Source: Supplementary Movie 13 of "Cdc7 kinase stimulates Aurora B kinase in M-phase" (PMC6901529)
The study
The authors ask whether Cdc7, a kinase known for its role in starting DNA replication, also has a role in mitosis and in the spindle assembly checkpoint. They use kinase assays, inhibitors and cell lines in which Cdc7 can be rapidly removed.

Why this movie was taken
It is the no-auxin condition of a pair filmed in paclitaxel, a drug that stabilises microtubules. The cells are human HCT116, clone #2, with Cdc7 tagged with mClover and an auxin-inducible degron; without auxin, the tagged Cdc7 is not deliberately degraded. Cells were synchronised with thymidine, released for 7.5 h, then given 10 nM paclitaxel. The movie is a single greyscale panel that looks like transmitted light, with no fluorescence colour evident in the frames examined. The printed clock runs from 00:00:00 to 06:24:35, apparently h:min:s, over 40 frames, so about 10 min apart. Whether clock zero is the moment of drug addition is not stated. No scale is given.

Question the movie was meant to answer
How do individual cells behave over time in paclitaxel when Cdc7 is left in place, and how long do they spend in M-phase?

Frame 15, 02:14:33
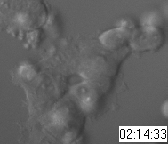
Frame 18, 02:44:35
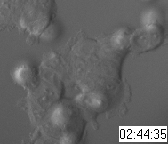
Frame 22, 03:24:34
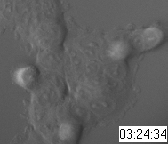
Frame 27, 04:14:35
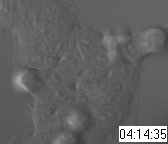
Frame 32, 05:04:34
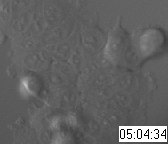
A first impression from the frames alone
Apparent nuclear recovery more than two hours before spreading, then a switch-like flattening. Seen: the cell shows two unequal lobes at 02:04, then stays thick. A nuclear outline with a nucleolus-like spot appears in it by 03:14, yet it remains raised until 05:24, then is a low dome at 05:34 and merged into the sheet by 05:54. Known: nuclear reassembly and adhesion recovery both normally follow the fall in Cdk1 activity, and usually come close together. Inference: a nucleated cell may be mechanically or adhesively blocked from spreading, then released abruptly, so scoring roundness would greatly overstate its M-phase. A covered neighbour's nucleus is the main alternative.

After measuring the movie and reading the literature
A drug-treated cell stays tall after leaving mitosis
One paclitaxel-treated cell probably leaves mitosis about two hours into the movie and shows a nucleus-like disc by three hours, but stays tall at the edge of its patch for about 2.5 hours more before sinking into the sheet within 20-30 minutes.

This rests on 1 cell, and the decisive tests (DNA, cyclin B, adhesion and depth imaging) cannot be run on this unlabelled movie.

Cells normally rebuild the nucleus and re-attach soon after leaving mitosis. The first reader proposed that one paclitaxel-treated cell uncoupled the two. The shape sequence is visible. The cell rounds at 00:14, shows two unequal lobes at 02:04-02:14 and becomes a compact raised body. A rimmed, nucleus-like disc appears in its outline at 02:54 and is clearest from 03:04 to 03:44. The body is tall at 05:24, domed at 05:34 and merged by 05:54. The bright-crescent area stays at 136-180 px in frames 19-34, then falls to 90 and 0. The body had already slid about 13 px toward the sheet over 80 min, so 'switch-like' overstates it.

Whose nucleus is it? In frames 21-27 the disc stays with the raised body while the lower neighbour's nucleus moves 12 px; an upper neighbour stays put. Three results weaken this. In frames 27-34 disc and lower neighbour both move right. The tracking window can include the crescent's edge. The same cell while mitotic holds an equally trackable spot, and the disc's spot fades after frame 24. A sister directly below is not excluded. Nuclear return is likely, not shown.

The delay is about 200 min from lobing. By eye, 3 other exit sites in this movie flattened sooner: a central group in 30-40 min, and cells at upper right and bottom in about 60-70 min. An exit in the paclitaxel-plus-auxin movie took about 30-40 min, and divided cells without drug stay thick for roughly an hour. No clear repeat was found in 0 of 5 other movies, partly on sampled frames. No drug or Cdc7 effect can be claimed.

If M-phase ended at the lobing it lasted about 110-120 min; to flattening, 320-330 min (inference from the clock). But the paper's stated endpoint is daughter separation or decondensation, and Fig. 6e plots only durations; nothing shows this cell was scored by roundness.

PMC5081682 already describes HCT116 cells in paclitaxel with cytokinesis-like exit and reorganisation hours later, including decondensation from 13.1 h and reforming at 31.6 h. PMC3535415 separates cycling from spreading. I read this as a probable, modest instance of known behaviour; the cause of the delay is untested.

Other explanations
1. Still mitotic until about 05:24, the disc being DIC texture. About 0.15. For: the mitotic-stage cell carries an equally trackable spot and the disc fades. Against: lobing at 02:04, a smaller body afterwards, and a rimmed disc over several frames.
2. The nucleus belongs to a cell beneath, including a sister daughter. About 0.17. For: the disc is sharp in the focal plane of the flat cells; the bright body overhangs a sharp basal edge in frames 28-33; the disc and the lower neighbour both move right in frames 27-34. Against: they move differently in frames 21-27, and the upper neighbour stays put. A sister directly below would move with the body and is not excluded.
3. A focus or display artefact makes the flattening. About 0.03. Against: neighbours do not change alike at frames 34-36.
4. A re-rounded interphase cell, or an entosis-like contact. About 0.05. PMC5505699 reports taxane-promoted mitotic entosis. Against: this cell ends flat and merged.

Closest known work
PMC5081682 (opened), nearest: HCT116 H2B-DsRed, thymidine-synchronised, 100 nM paclitaxel. One cell exits cytokinesis-like at 33.6 h and is 'reorganized' at 42.9 h; another begins decondensation at 13.1 h and reforms as a larger cell at 31.6 h. Same: cell line, drug, aborted-cleavage exit, hours-long lag before reorganisation. Different: 10x dose, chromatin marker, longer lags. Left as new: at most one instance at 10 nM in which a nucleus-like disc is seen in a cell that stays tall, with the flattening timed.
PMC3535415 (opened): cycling N2A cells; its abstract concludes that cycling cells can proliferate independently of spreading. No paclitaxel.
PMC7614879 (opened): times post-mitotic re-spreading in MCF10A with Ras; minutes scale.
PMC9520339 (opened): fates under taxanes, including unequal division and slippage; passages read do not time nucleus against spreading.
PMC5505699 (opened): taxol-promoted mitotic de-adhesion and entosis.
PMC4868679 (opened): Mcl-1 and slippage; background.
PMC6122981 (abstract only): CDK1 controls adhesion.

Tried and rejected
A bright spot as proof of a nucleus: rejected, the mitotic-stage cell gives an equally trackable spot. A covered flat neighbour: two tracked neighbours do not match over the whole period, but the lower one moves the same way in frames 27-34 and a sister below is untested. My earlier wording that the neighbour drifts the other way was wrong and is withdrawn. Switch-like flattening: softened, since a slide of about 80 min precedes it. Upper right cell, frames 23-40: not used as a repeat, tall without a readable nucleus after frame 24. Nocodazole Movie 15: too crowded. HeLa H2B Movie 9: no clear decondensed-yet-round cell picked out, sampled frames only. Searches 27, 28 and 33 gave nothing closer.

